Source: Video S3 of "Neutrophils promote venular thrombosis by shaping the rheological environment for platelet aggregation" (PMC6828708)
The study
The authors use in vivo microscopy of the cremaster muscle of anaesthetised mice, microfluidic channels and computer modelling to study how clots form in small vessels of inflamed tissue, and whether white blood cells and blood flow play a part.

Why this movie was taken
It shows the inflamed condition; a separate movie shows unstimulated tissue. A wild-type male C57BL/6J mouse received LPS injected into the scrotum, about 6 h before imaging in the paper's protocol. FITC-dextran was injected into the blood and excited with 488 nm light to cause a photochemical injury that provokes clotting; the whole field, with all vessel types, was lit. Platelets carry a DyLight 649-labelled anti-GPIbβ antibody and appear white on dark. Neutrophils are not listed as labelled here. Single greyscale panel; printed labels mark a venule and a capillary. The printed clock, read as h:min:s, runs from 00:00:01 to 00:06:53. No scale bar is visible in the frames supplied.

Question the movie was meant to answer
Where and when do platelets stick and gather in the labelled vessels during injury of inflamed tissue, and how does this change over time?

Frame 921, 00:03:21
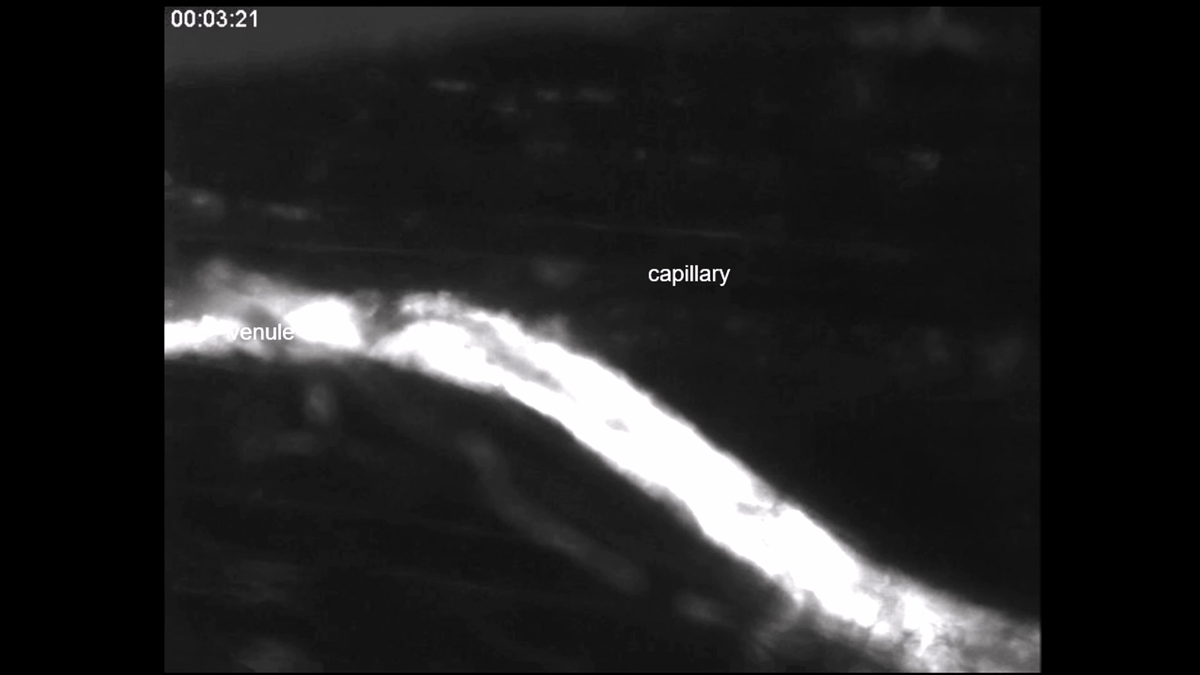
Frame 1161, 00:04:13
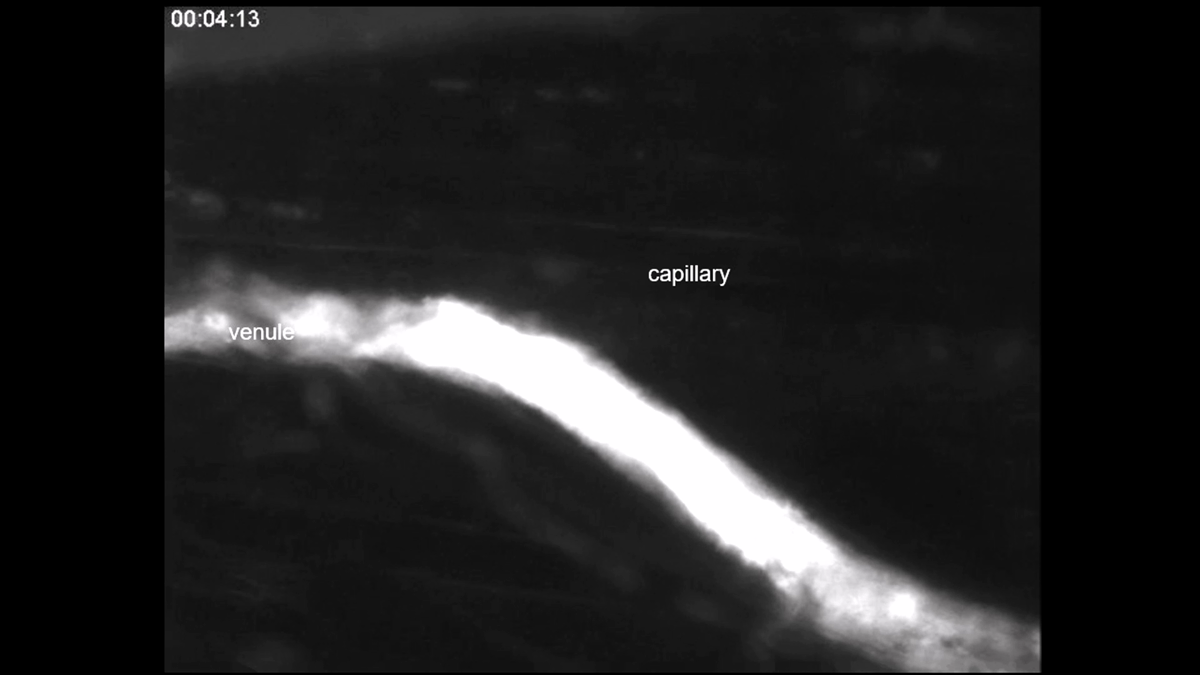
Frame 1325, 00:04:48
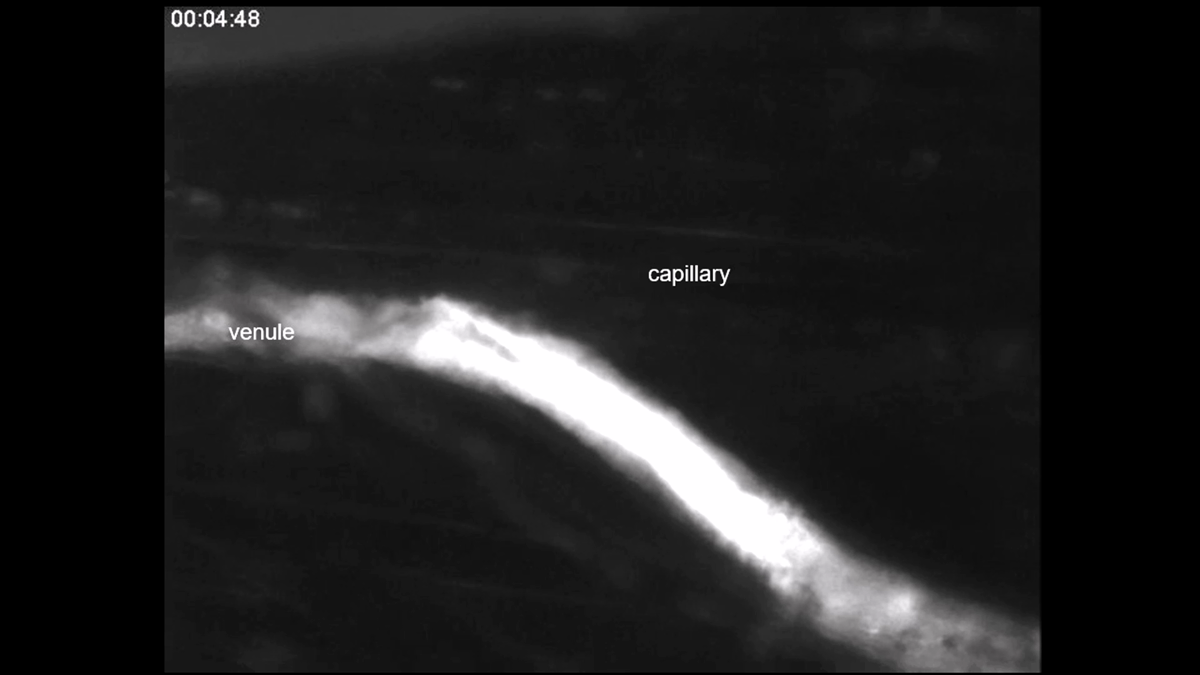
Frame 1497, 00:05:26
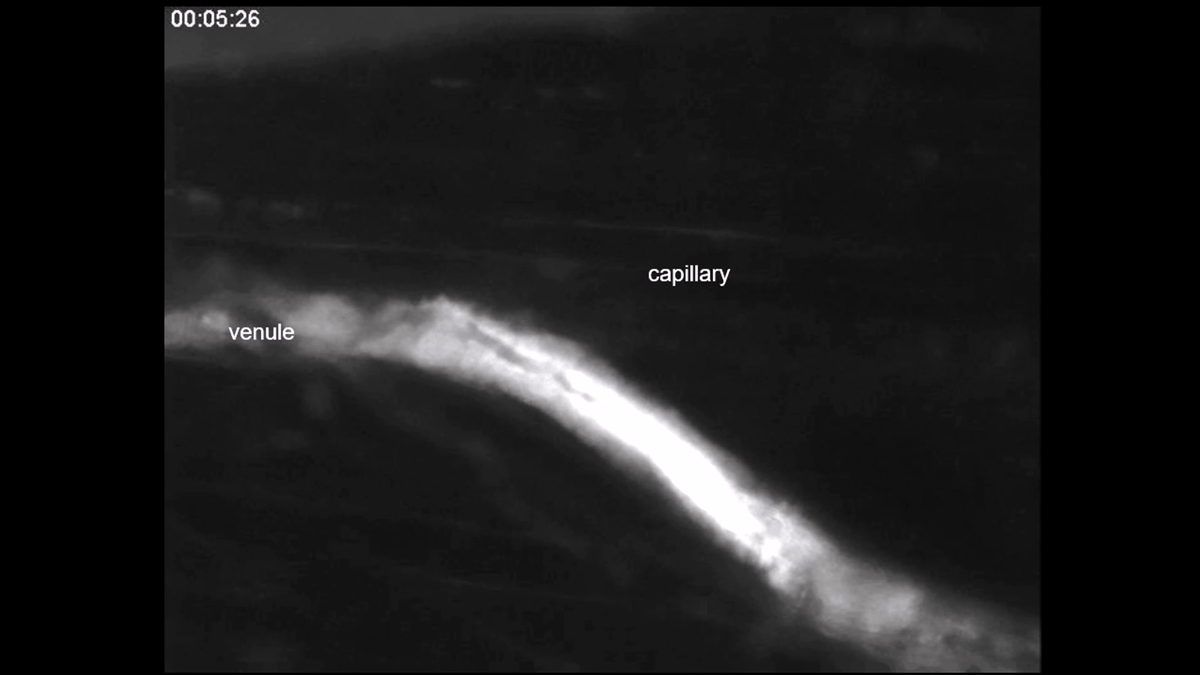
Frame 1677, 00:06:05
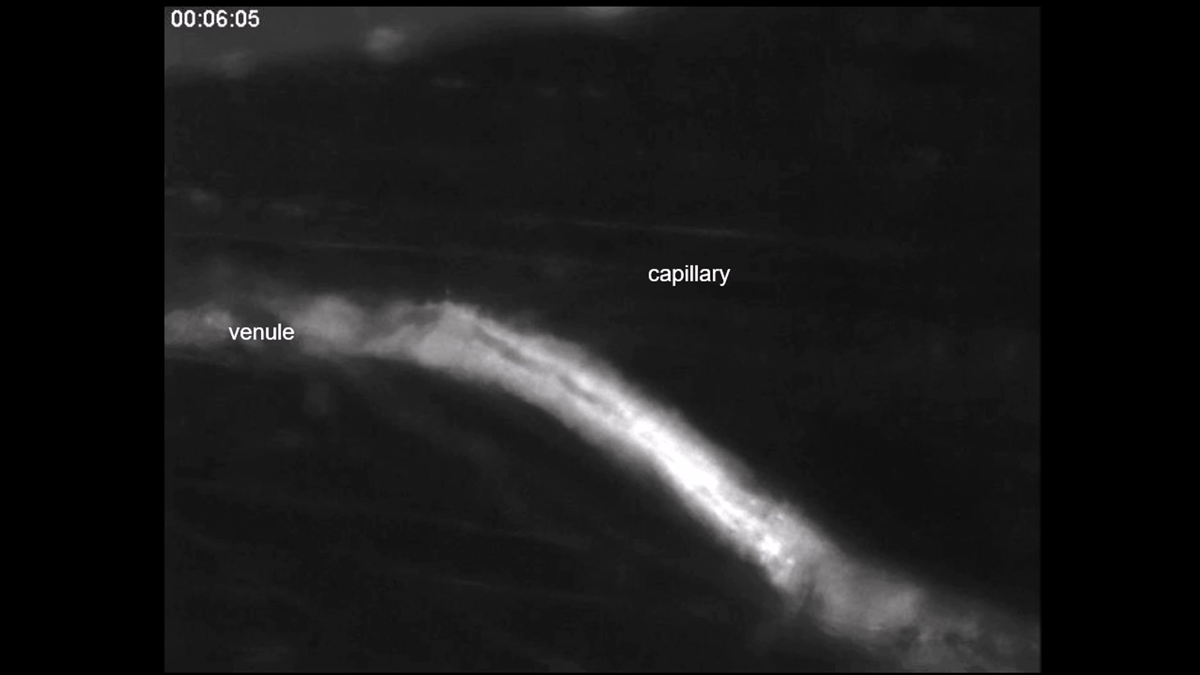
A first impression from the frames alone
The venule closes from upstream toward the bend by apposition of two wall deposits, which keep a visible seam. Seen: the channel narrows into a slit, is pinched into a pocket by about 3:15, and closes last near the bend by about 3:47. As saturation falls from about 4:36, dark gaps return along the same line and join into a long, off-centre seam that persists to the end with nothing visibly crossing it. Inference: the occlusion is two compact linings pressed together rather than one mass, with weak cross-seam bonding or trapped plasma, red cells or fibrin. Such a seam could be a preferred path for later reopening or lysis. Contraction and bleaching could both enhance it.

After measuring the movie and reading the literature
A dim line persists inside a clotted venule
In one inflamed venule, platelet deposits on both sides grew inward until the picture became too bright to read, and when the glow faded a dim lengthwise line appeared in the downstream part of the clot close to, but not exactly on, the last visible gap; the movie cannot show what the line is.

What the idea most needs - depth stacks, a tracer after closure, labels for fibrin, red cells and leukocytes - cannot be had from this movie, and the moment of closure is hidden by clipping. What follows concerns one venule.

In this inflamed venule platelets settle along both walls. Blood moves from lower right to upper left. From about 2:30 the deposits form two bright linings with a dim channel between them. The channel narrows, breaks into pockets and disappears toward the bend, downstream. A second gap near the upstream end also fills late, so this is not one clean wave.

"Closes" goes beyond the pictures. While the channel vanishes, it and its flanks reach the top of the display range. In a widefield image, bright platelets above and below an open slit would look the same. Hints of stopping come from elsewhere: flicker falls downstream, and leftward creep nearly ends by about 4:42. Static platelet light also lowers relative flicker, so this is suggestive only.

As the image dims, a dark line appears in the downstream part of the clot. It is real: a dip at 18 of 18 sampled positions, fixed in place for over two minutes. Its raw contrast is nearly steady, as dimming of an existing structure would give. Against that, background-subtracted depth grows at some positions (0.70 to 0.55 at one), and the dimming is uneven. Unmasking is probably the main effect but may not be the only one.

Is it the old channel? Probably in some form. Yet over much of its length it lies 5 to 10 pixels to one side of the last visible gap, and the clot moved lengthwise in between. One map comparison gives no match and a better-controlled one a moderate match. A groove between aggregates in another plane remains a fair rival. No moving object was detected along it, but those fainter than about eight grey levels would be missed, and variation on the line is slightly above its flanks. Its depth resembles that of the plainly open channel, so depth cannot separate a sealed seam from a slit.

Compact linings, weak bonding and a route for lysis are untested. Unequal creep of the two edges is a hint only.

The paper prints the two-band stage at 180 s and says aggregates merge to occlude the venule; I found no mention of the later line. None of five other movies can test it. Thrombi built from separate aggregates are already described in vein puncture wounds (abstract only). This is a modest new instance of a known kind.

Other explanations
1. Surface groove or fold, or a gap between aggregates in another plane, unrelated to the last lumen (about 25%). For: lateral offset, widefield projection, oblique course, blind end in the mass. Against: similar axial region and direction as the last gap.
2. Persisting open slit with slow or cell-poor flow (about 10%). For: closure is hidden by clipping; the plainly open channel at frames 801-865 had 0.57-0.84 of its weaker flank at most positions (upper bounds, flanks partly clipped; range 0.40-0.90) and the final seam 0.55-0.79 at its clearest, so depth does not separate open from closed; variation along the line is slightly above both flanks. Against: no directional motion of amplitude 8 or more; creep nearly ends by about 1297; downstream flicker falls from 3.5% (frames 300-450) to 0.8% (1200-1350, when unclipped), although added static platelet light also lowers relative flicker.
3. Trapped plasma, red cells, fibrin or leukocytes: a sub-case of the best explanation; one channel cannot tell.
4. Late deepening by contraction, lysis or uneven bleaching (remainder, about 5% as sole cause). For: background-subtracted deepening at x=300-340. Against: raw ratio nearly steady; width at a fade-scaled threshold changes only from about 70-75 to 68-70 px.
5. Pure display artefact: rejected. The line is tens of grey levels deep and fixed for over 2 min. Its vanishing and return are, at least in large part, display effects.

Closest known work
Nearest paper opened: PMC6828708, the source (in passages). Same: two-band stage at 180 s, aggregates merging to occlude. Left as new: only the later dim line in one venule.
Not opened, abstract or its opening only: PMC8445961 - mouse jugular puncture thrombi are vaulted structures built from separately nucleated aggregates, not solid plugs; same idea, other vessel, injury and method. PMC12072639 - same puncture-wound system. PMC9298929 - stroke thrombi have red-cell-rich and platelet-rich areas; human large arteries. PMC6524864 - clot contraction in venous thrombi; bears on the contraction rival. PMC3401143 - LPS enhances cremaster venule thrombosis; nothing on a seam in what was shown.
Eight searches, limited to titles and abstracts, returned no report of a lengthwise seam after venular occlusion.

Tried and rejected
Whole-core correlation of first with last saturation: +0.07, against the match; by segment it ran from -0.22 to +0.24. Shifting one map by 80-140 px gave -0.66 to -0.69, probably the axial gradient, so a per-column test with a flipped control was used instead, giving moderate support. Flicker in the seam during closure: unusable, clipped. Percentage flicker between seam and flank: not intensity matched, so residuals in grey levels with injected blobs were added; they too are slightly higher on the line. Velocity by cross-correlation at the upstream end in the open phase gave only slow creep, so flow direction rests on kymographs. Claiming a constant contrast ratio: weakened, because background-subtracted depth increases at x=300-340. Lateral contraction as the main cause: little width change.

